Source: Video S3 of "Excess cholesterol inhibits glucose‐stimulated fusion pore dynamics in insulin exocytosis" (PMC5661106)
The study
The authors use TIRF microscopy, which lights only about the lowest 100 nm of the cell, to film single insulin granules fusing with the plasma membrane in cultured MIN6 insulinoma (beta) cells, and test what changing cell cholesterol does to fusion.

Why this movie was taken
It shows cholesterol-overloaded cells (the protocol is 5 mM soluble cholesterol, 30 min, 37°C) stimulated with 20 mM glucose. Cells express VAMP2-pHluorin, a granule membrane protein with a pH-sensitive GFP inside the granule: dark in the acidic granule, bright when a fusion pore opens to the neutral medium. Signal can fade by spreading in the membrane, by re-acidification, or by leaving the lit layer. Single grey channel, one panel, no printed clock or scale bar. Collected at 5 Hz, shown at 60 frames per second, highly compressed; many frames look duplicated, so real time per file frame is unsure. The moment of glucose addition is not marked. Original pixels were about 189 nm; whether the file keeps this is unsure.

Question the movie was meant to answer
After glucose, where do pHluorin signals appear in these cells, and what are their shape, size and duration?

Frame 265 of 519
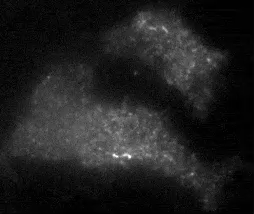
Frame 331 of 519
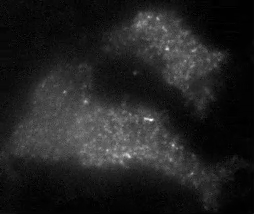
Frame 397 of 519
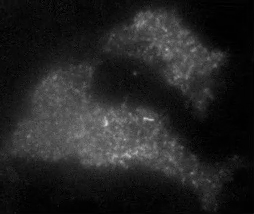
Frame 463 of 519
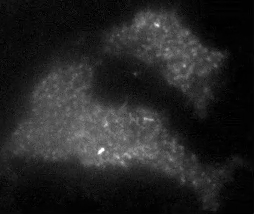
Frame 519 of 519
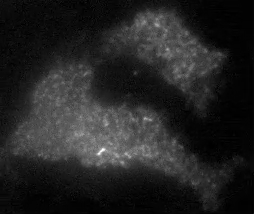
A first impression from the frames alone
The last rod grows after it opens, a second class of elongated signal. Unlike the arc, this signal starts as a short thick body (459), becomes longer and kinked by 474, is straight by 489-504, and is thinner at 519. The notes record two successive length gains of about a quarter, without a separate second point. Growth followed by narrowing fits one large opened compartment being drawn into a tubule, with VAMP2 kept inside. Two mechanisms, pre-elongated and post-fusion elongation, may therefore coexist. Display saturation can exaggerate the width early on.

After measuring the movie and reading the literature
One fused granule rod bends, lengthens, then straightens
In one cholesterol-loaded insulin cell, one of the fluorescent rods that light up on fusing with the surface bends and lengthens by about a quarter within four seconds and then straightens, while comparable rods stay the same or shorten.

What cannot be tested comes first. The cause of the shape change would need unclipped data, a depth or membrane marker, or inhibitors; none is in this file. The claim kept is about one rod.

When an insulin granule carrying VAMP2-pHluorin fuses, its lumen turns neutral and it lights up. In cholesterol-loaded MIN6 cells the authors saw rods rather than spots and read them as granules joined before opening. The question is whether the last rod formed its length after opening.

It lights up at frames 457-458, already elongated. A fit that allows for clipped pixels gives a curved length of 6.6 px, then 8.5 px by 15-20 frames, then 8.0-8.2 px: one gain of about a quarter, over by about 4 s if frames are 0.2 s apart. End-to-end length keeps rising only because the bend straightens. A simulated constant rod does not grow, and the authors' darker montage shows the same sequence. Thinning is not supported: width stays near the blur limit.

Among five rods with stable fits, one lengthens. Rod v dips and recovers, rods iii and vi shorten from 10.4 to 8.0 and 12.1 to 9.6 px, and the long tubule of Video S4 shortens as it fades. Rod ii opens out its bend but its fit is unstable, and the iv pair could not be measured. The paper's panels for iii and vi also become more compact. Rods therefore change shape in both directions, which counts against a special lengthening class. The better reading, inferred, is that an already elongated open structure bends, tilts or extends. The authors say this rod later vanished and came back by moving in depth. A further granule joining at one end is not excluded.

A diffuse glow builds around this rod while it dims, far above random places. Tested on six rods, it is clean only here: iii has a new rod beside it, vi is marginal, ii and v are within chance, and S4 falls. Escape of VAMP2, deeper granules or membrane settling could each explain it, so it is a lead, not a result.

The paper shows this event as Fig. 5A vii without describing the shape change, and uses 'elongation' only for Video S4. The nearest outside paper opened, PMC10761761, already describes enlarging and elongating fused compartments in chromaffin cells. What is new is small: measurements of one rod, set beside others that mostly do not lengthen.

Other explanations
1) Round compartment drawn into a tubule (first reader), about 10%. For: length increases with no second punctum. Against: elongated from the first lit frames; no narrowing with lengthening; 2 of 5 stably fitted rods shorten clearly.
2) Another granule joining at the upper-right end, about 20%. For: new length appears at one end and off axis; rod signal rises slightly, 4725 to 5092. Against: no flash or clear step, but clipping weakens this test.
3) Display or codec artefact, under 5%. Against: paper's darker montage, simulation, timing off the codec refreshes.
4) Side-by-side granules not joined, about 5%. Against: continuous body, common fading.
For the HALO (seen, cause untested): VAMP2 escape into plasma membrane about 30%; deeper joined granules seen as blur about 25%; membrane settling on the glass about 30%; glare or codec smear about 15%. It is clean in only 1 of 6 rods, absent at v and falling at S4.

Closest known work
PMC5661106 (source, opened): the same event in Fig. 5A vii, read as pre-fused multigranular exocytosis. New here: only the measured length, bend and straightening of this rod, the comparison with other rods, and the local halo.
PMC10761761 (opened, passages; nearest outside paper): review of chromaffin and other cells; fused compartments may shrink, enlarge or receive another vesicle, and sequential compound fusion can dilate into 'a larger and elongated' profile. Same: shape change after fusion, including elongation. Differs: cell type, STED side views, no pHluorin rods or cholesterol load.
PMC11795275 (opened, passages): compound exocytosis in human beta cells by cargo probes; passages read do not describe tubule lengthening.
PMC8083903 (not opened, abstract opening): fusion intermediates in INS-1 cells under high glucose.
PMC5013665 (not opened, abstract opening): actin and tension control merging of fused vesicles.

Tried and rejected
A first free curve fit ran away after frame 481 (arc up to 53 px) and was discarded; bounded, fixed-blur fits replaced it. Low-threshold lengths (12-14 px) are inflated by the halo and not used. The automatic elongated-event detector missed rod vii itself, so its negatives in S1 and S2 are weak and rest on inspection. Rods ii and iv were fitted but not counted: arc unstable. Halo as a general feature rejected: 1 of 6 clean. Seven searches gave no report of a pHluorin rod lengthening after opening in beta cells; that is limited to titles and abstracts.

